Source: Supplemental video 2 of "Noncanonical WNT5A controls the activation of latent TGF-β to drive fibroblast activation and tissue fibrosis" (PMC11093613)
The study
The authors examine what the secreted ligand WNT5A does to human dermal fibroblasts and in mouse fibrosis models, and test the roles of the kinases JNK and ROCK, integrin αV and the cytoskeleton.

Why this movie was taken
It belongs to a set of three live recordings of human dermal fibroblasts given recombinant WNT5A, with or without a JNK or ROCK inhibitor, filmed on a spinning disk microscope. By file order this is probably WNT5A plus the JNK inhibitor, but no label confirms which inhibitor was used. Four panels show the same part of one cell: F-actin (red), vimentin filaments (green), microtubules (cyan) and the merge. Dashed yellow and white lines are drawn around the cell edge; their meaning is not stated. The printed clock runs from 21 to 87 min in the usable frames; whether it counts from WNT5A addition or from the start of imaging is not stated. Scale bar 10 µm.

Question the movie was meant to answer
Under this treatment, do the cell outline and the three filament systems change over time, and if so, where?

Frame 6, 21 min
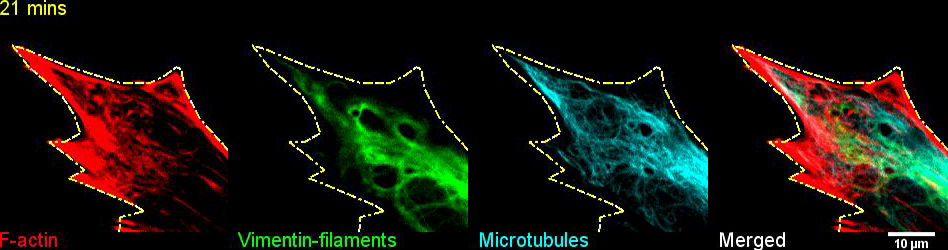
This dermal fibroblast, introduced by the opening title card as unstimulated, holds its shape through a balance between contractile actin, which pulls on adhesions, and microtubules and vimentin, which carry transport and give mechanical support. In other cells, WNT5A acts largely without β-catenin, through Rho-ROCK, which drives myosin contraction, and Rac-JNK, which influences protrusion and microtubule behaviour. The experiment asks whether the edge and the three networks still reorganise under WNT5A when one kinase, probably JNK, is blocked.

The cell is spread and polarised, with one long tapering protrusion and several shorter corners. F-actin is densest along the cortex and in these corners, and the edge curves inward between them, as expected of a cortex under tension between anchored points, although adhesions are not labelled. Deeper in, straight actin bundles resembling stress fibres run roughly along the cell's long axis.

Microtubules fan out from the cell body and converge into the long protrusion, while vimentin is concentrated in the cell body and thins toward the tip. Both largely stay out of the actin-rich corners. Vimentin also loops around round gaps, some of which microtubules skirt too; these are probably vacuoles or large organelles. Since the cell has not yet received WNT5A, this arrangement is its starting state and not a response.

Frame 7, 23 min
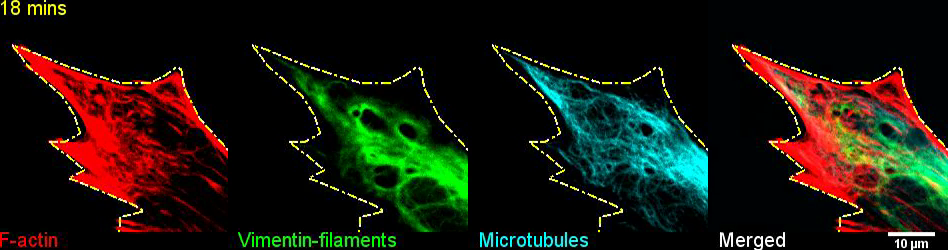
The unstimulated fibroblast holds its architecture over about three minutes. The clock falls from 21 to 18, so it is probably counting down to WNT5A with its minus sign cut off, and time runs forward. The long protrusion, the corners and the inward-curved cortex between them match in both frames, so the edge shows no clear net advance or retraction. That fits a cortex whose tension is balanced by stable anchorage, though neither force nor adhesions are measured.

Inside, F-actin brightens by about a third and more of the fine bundles show, yet the recognisable ones keep their positions and orientation. Vimentin brightens by about a quarter and microtubules by about an eighth in the same step. Three separate networks would hardly assemble together in three minutes, so a focus or exposure change is likelier than new actin. Vimentin still loops around the same round gaps, and microtubules still converge into the protrusion. Individual microtubules typically turn over within minutes, so their array may persist while its members exchange. This sudden shared brightening warns that intensity alone will not report a response.

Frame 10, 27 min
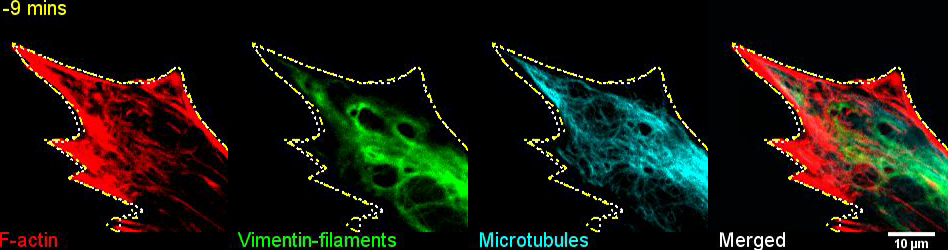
The fibroblast is still in its unstimulated baseline. The clock now reads −9 min after 18, 15 and 12, so those earlier readings, and the 21, had lost their minus signs.

Over these nine clock minutes the cell keeps its polarity, its anchored corners and its inward-curved cortex. The two outlines separate by about a micrometre or less, mainly along the concave edge and around the side corners. One stays as drawn at the start while the other is redrawn, so they are probably a reference and the current edge. The actin border itself shifts by no more than about half a micrometre, so this suggests minor edge fluctuation at most.

F-actin behind the side corners becomes patchier and small gaps open, perhaps ordinary filament turnover. All three networks also dim together, back to about their brightness at −21 min; since they had brightened in between, focus or exposure explains this better than bleaching. Vimentin keeps its loops and microtubules keep converging into the protrusion. Changes of this size are the background any later response must exceed.

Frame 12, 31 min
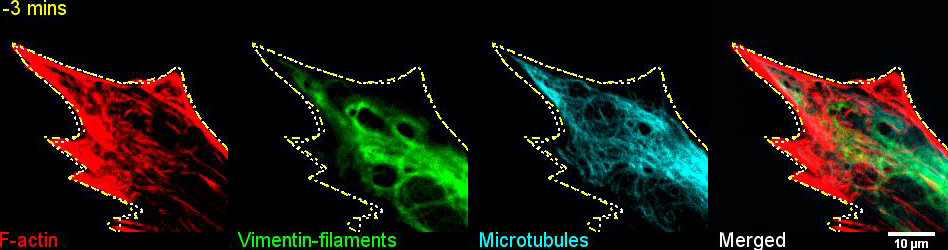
The fibroblast stays in a steady state as the clock nears zero, presumably when WNT5A is added. From −9 to −3 min the protrusion, corners and inward-curved cortex hold their places, so any cortical pull is still balanced by anchorage. The two outlines keep the same spacing, so the small gap between reference and current edge is not a growing displacement.

The fine actin mesh behind the side corners shifts slightly from frame to frame, while the longer bundles persist, consistent with local filament turnover within a stable framework. The patchiness noted earlier does not clearly progress. Vimentin still encloses the same round gaps, and microtubules keep their convergence into the protrusion, with only slight changes among fine strands at the array's margin.

This baseline cannot show what the inhibitor does, since it is not stated whether it is already present.

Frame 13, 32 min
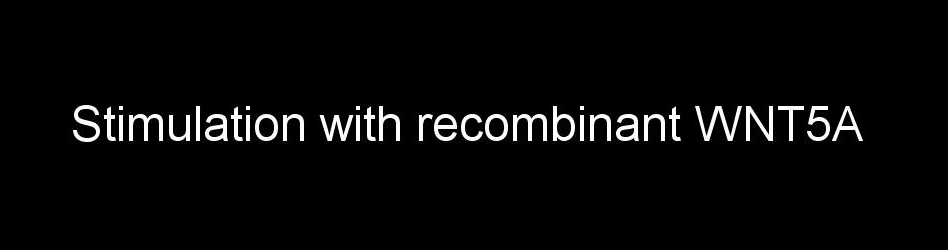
The fibroblast now meets recombinant WNT5A: a title card announces stimulation, so the frames up to −3 min are its baseline. The cell is not shown here, so no response can be read yet.

In other cells, WNT5A binds Frizzled and ROR-family receptors and signals through Dishevelled to Rho-ROCK and Rac-JNK. In breast cancer cells, recombinant WNT5A raised active RhoA to a maximum at 30 min and required Dishevelled to do so (PMC3360006), so this recording is long enough to catch a Rho-driven response. If ROCK signalling rises here, myosin should pull harder on cortical actin, and the edge would probably draw inward where anchorage is weakest, with vimentin and microtubules following. In human dental papilla cells, JNK inhibition blocked WNT5A-induced adhesion complexes but not the cytoskeletal rearrangement (PMC3700942), so blocking JNK need not silence actin altogether. If the blocked kinase is needed for contraction, the edge should stay within the baseline fluctuation of about a micrometre. The card names only WNT5A, so an inhibitor could have been present beforehand, or absent altogether.

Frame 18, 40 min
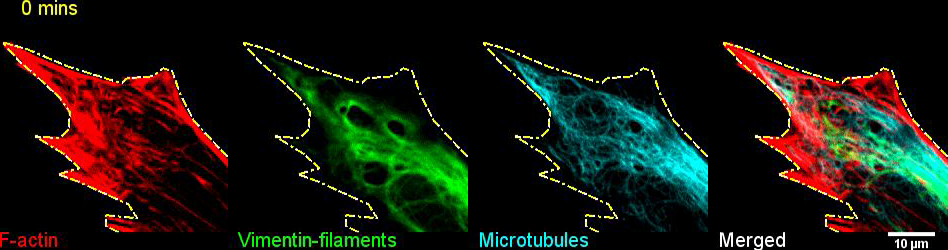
The fibroblast is at time zero of WNT5A stimulation and has no visible response yet, as expected if receptor signalling has only just begun. The long protrusion, the anchored corners and the inward-curved cortex recorded before the title card are all still there. All three networks sit about 2 µm further along in the field, but they moved together as one, so this is a stage shift and not cell movement.

The two edge outlines now coincide around the cell, whereas they were slightly apart in baseline. The reference has therefore probably been redrawn at time zero, with the other line following the current edge. Later separation would then report net retraction or advance.

The starting arrangement is layered. Actin forms the outer cortex and fills the corners, while microtubules run just inside it and converge into the protrusion. Vimentin stays mostly deeper, wrapping the same round gaps. If WNT5A raises contractility, the actin-rich margin should probably move first, with the inner networks following or resisting. Whether an inhibitor is present remains unknown.

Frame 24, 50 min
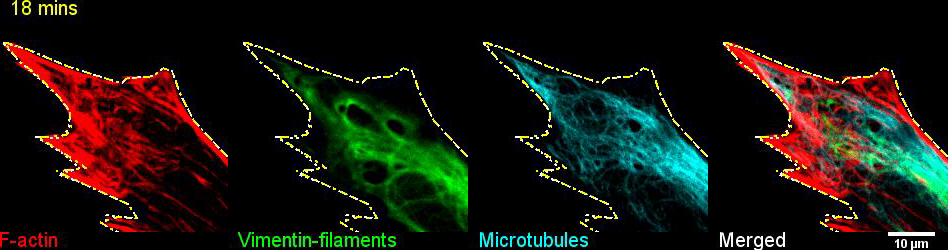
The fibroblast has not contracted in the first 18 min of WNT5A: the long protrusion, the upper corner and most of the cortex still lie on their time-zero outline. The two outlines part only around the side corners, the notch between them and the narrow tongue of cell beyond, by roughly a micrometre or less. That separation appears by 3 min and does not grow steadily, so by itself it stays within the baseline fluctuation.

F-actin gives one early hint of outward movement. From about 9–15 min, faint F-actin appears just beyond the time-zero line on the side of the first side corner that faces the long protrusion, about half a micrometre out by 18 min. The dense actin inside that corner becomes slightly dimmer over the same minutes, so the fringe is not general brightening. It is probably a thin, weak protrusion, still no larger than baseline movement.

The mesh behind the side corners becomes somewhat patchier, and fine strands brighten inside the gap in the upper corner, probably local filament turnover. Vimentin keeps its loops around the same round gaps, and microtubules still converge into the protrusion, so neither is being dragged inward. The missing contraction would fit a blocked pathway, but also a slow or weak response.

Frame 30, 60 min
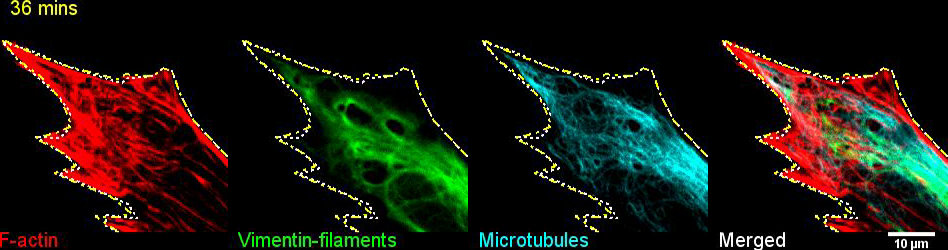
The fibroblast keeps its anchored shape through 36 min of WNT5A, but its F-actin border has begun to spread outward at one place. In the notch between the long protrusion and the nearest side corner, faint F-actin advances from about the time-zero line at 18 min to 0.7 µm beyond it at 24 min and about 1 µm at 36 min. A thin actin sheet is probably protruding into the notch, perhaps by ordinary Arp2/3-driven assembly. The direction is outward, opposite to what a rise in cortical pull would give, though the step is only about twice the movement seen in baseline.

On the far side of the cell, the F-actin cortex along the outer flank of the upper corner thins and sits about half a micrometre further in, and darker gaps begin to open behind it. This is too small and local to call contraction; it is probably cortical remodelling.

The dense band along the concave edge and the longer bundles persist. All three networks brighten together near 24 min, most in F-actin, which resembles the shared brightness jump in baseline and is not evidence of assembly. Vimentin still encloses the large round gaps, and microtubules still converge into the protrusion, so neither network is visibly collapsing or being pulled inward.

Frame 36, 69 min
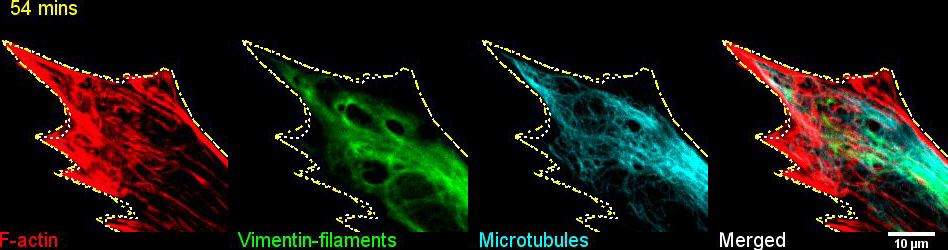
The fibroblast is still not contracting after 54 min of WNT5A, and the thin actin sheet in the notch beside the long protrusion keeps its ground and creeps a little further. Its faint F-actin edge goes from about 1 to 1.5 µm beyond the time-zero line. The drawn outline jumps there in one step at 45 min, to 1.4–1.8 µm, but the F-actin was already beyond the line before that, so the protrusion is gradual. It still runs opposite to what stronger cortical pull would give.

The upper corner remodels the other way. Between 36 and about 48 min its outer-flank cortex thins to a narrow strand, its F-actin border ends up 0.8–0.9 µm inside the time-zero position, and an F-actin-poor gap opens behind it. The drawn edge stays put, so actin probably withdrew or disassembled beneath a membrane that did not follow; the membrane itself is not labelled.

The dense actin band behind the notch stays put while the deeper mesh shifts from frame to frame, probably through turnover. Vimentin loops and the microtubule array move by no more than about half a micrometre, together and with no pull away from the margin. The missing contraction fits inhibition, but still does not prove it.

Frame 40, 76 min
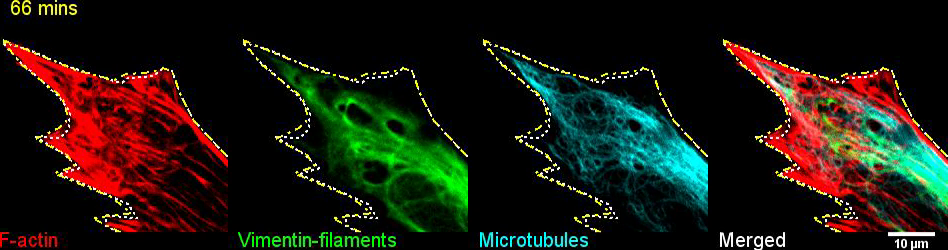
The fibroblast has settled again after its small edge changes: between 54 and 66 min of WNT5A the margin neither contracts nor keeps spreading. The sheet in the notch still carries faint F-actin about 1.5 µm beyond the time-zero line, but gets no wider. Protrusion there has probably come back into balance with membrane tension and actin turnover. The thinned cortex on the upper corner's outer flank also holds its new position, so that withdrawal was a limited event too.

Behind the second side corner, small actin-bordered gaps become clearer from 57 min and persist, while the dense actin next to them and the longer bundles hold their places. This probably reflects local mesh turnover. Interior F-actin also brightens by about a quarter, but vimentin rises by nearly a fifth and microtubules by less than a tenth in the same minutes, in roughly the proportions of the baseline jump. A focus or exposure change is therefore likelier than new stress fibres.

Vimentin keeps the same loops and microtubules still converge into the protrusion, so the inner networks do not follow these small cortical changes. More than an hour without contraction makes a merely delayed response less likely, but cannot identify the blocked kinase.

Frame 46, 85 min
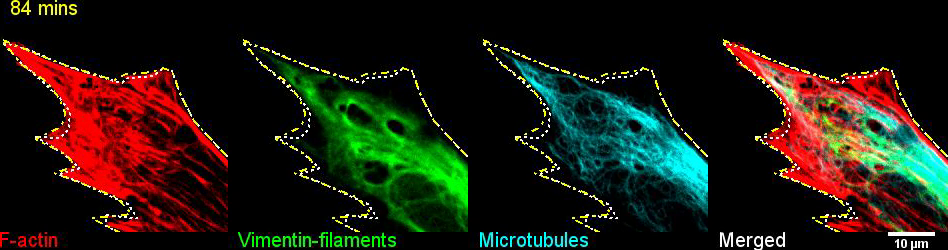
The fibroblast keeps its mechanical balance to 84 min of WNT5A: the long protrusion and corners hold their places, and the sheet in the notch fills with F-actin instead of withdrawing. Its outer edge barely moves, from 1.5 to about 1.7 µm beyond the time-zero line. Within it, F-actin brightens by about a third in the notch, and faint F-actin roughly doubles in the strip next to it along the concave edge, while the interior rises by only a fifth. Actin has probably thickened the sheet, which would help explain why it has lasted instead of passing as a ruffle.

The cortical mesh remains changeable. The small gaps behind the second side corner narrow and partly fill with F-actin, mostly after 75 min, so that opening was reversible. Local filament turnover could do this, but F-actin, vimentin and microtubules all look brighter by 84 min, so a focus or exposure shift may contribute. The F-actin-poor gap behind the upper corner's thinned flank stays open in part.

Longer actin bundles keep their orientation, vimentin its loops, and microtubules their convergence into the protrusion. The networks thus show no coordinated inward movement, consistent with blocked contraction, though this movie has no WNT5A-only cell for comparison.

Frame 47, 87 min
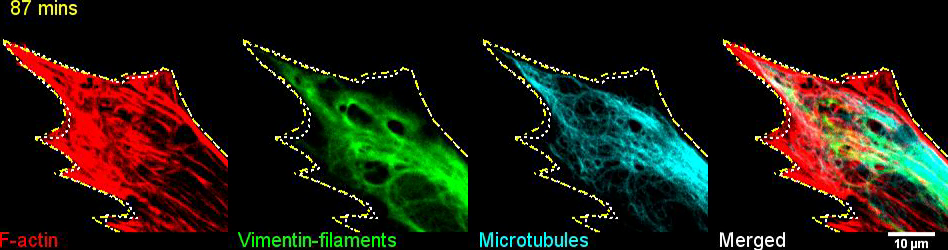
The fibroblast ends the recording in the same mechanical balance, with no contraction visible by 87 min of WNT5A. Over these three minutes the long protrusion, anchored corners and concave cortex stay put. The small sheet in the notch keeps its F-actin and its gain of 1.5–2 µm, so it still looks stabilised. The longer actin bundles and most mesh gaps are recognisable one by one; F-actin looks slightly brighter, too little to call assembly. Vimentin keeps its loops and microtubules their convergence into the protrusion.

Over the whole treatment, this cell shows cortical actin turnover, one small outward advance in the notch and a slight withdrawal of actin on the upper corner's flank, without coordinated inward movement of the three networks. The authors describe WNT5A alone as causing contraction, vimentin retraction and microtubule loss, and a fibroblast in a companion recording does draw its margin in strongly by 54 min of WNT5A. Against that, this quiet edge fits a blocked pathway. Unchanged shape does not rule out altered tension, however, and one cell cannot separate JNK inhibition, ROCK inhibition and an unresponsive cell.

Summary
A spread fibroblast keeps its shape when actomyosin pull on the cortex is balanced by anchorage, with microtubules and vimentin supporting the interior. This cell was recorded unstimulated (−21 to −3 min; the first labels have lost their minus signs) and from 0 to 87 min after WNT5A. In baseline, the long protrusion, actin-rich corners and inward-curved cortex stayed in place while the fine actin mesh changed. After WNT5A, the cell did not contract. From about 18–24 min, faint F-actin spread gradually into the notch beside the long protrusion, reaching about 1 µm beyond the time-zero edge at 36 min and 1.5–2 µm by 54 min; it kept that gain and filled with F-actin by 87 min. Between about 20 and 48 min, the actin cortex on the outer flank of the upper corner thinned and withdrew 0.8–0.9 µm, while the drawn edge stayed. Cortical mesh gaps opened and partly refilled, probably by filament turnover. Vimentin kept its loops and microtubules kept converging into the protrusion. All three signals brightened together after 54 min, F-actin most, as they had in one baseline step, so this is probably focus or exposure and not assembly.

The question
The outline changes little. The clearest change is the small outward advance in the notch; the outline jumps there at 45 min, but the F-actin moved earlier. F-actin changes most, in the notch, the upper corner and the cortical mesh, whereas vimentin and microtubules shift by no more than about half a micrometre (compare 0, 24, 54 and 87 min). The movie therefore answers whether this part of the cell contracts visibly: it does not. In the third recording of the set, a fibroblast given WNT5A draws its margin far inward by 54 min, and vimentin and microtubules retreat with it, so a contraction of that kind would have been seen here. What the treatment does is only partly answered, because this is one cell and no label names an inhibitor. File order is also a weak guide: the third recording, not the first, shows the contraction described for WNT5A alone. Blocked contraction fits, but so does an unresponsive cell.

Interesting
First, the notch advance lasts more than 30 min and gains F-actin, while microtubules and vimentin do not visibly follow. Locally stabilised actin protrusion could explain it. I am moderately sure of the advance, but not that WNT5A caused it. Labelling paxillin and membrane, with Arp2/3 inhibition, would separate new adhesion from ordinary edge fluctuation.

Second, the upper corner loses cortical F-actin along one flank while the notch gains it, so the actin cortex is not inert even without contraction. In human dental papilla cells, JNK inhibition spared WNT5A-induced cytoskeletal rearrangement (PMC3700942), which would fit, but ordinary turnover would too. Confidence in the withdrawal is moderate and in its cause low. Vehicle-treated cells, a membrane marker and phospho-myosin staining would test it.

Third, the same round gaps stay within vimentin loops, some also skirted by microtubules, from baseline to 87 min. Vimentin may cage long-lived vacuoles or large organelles; in adipocytes it forms a cortex around lipid droplets (PMC3938729). I am confident the gaps persist, unsure what they are. Endolysosomal and lipid-droplet dyes would identify them, and vimentin depletion would show whether the cage holds them in place.

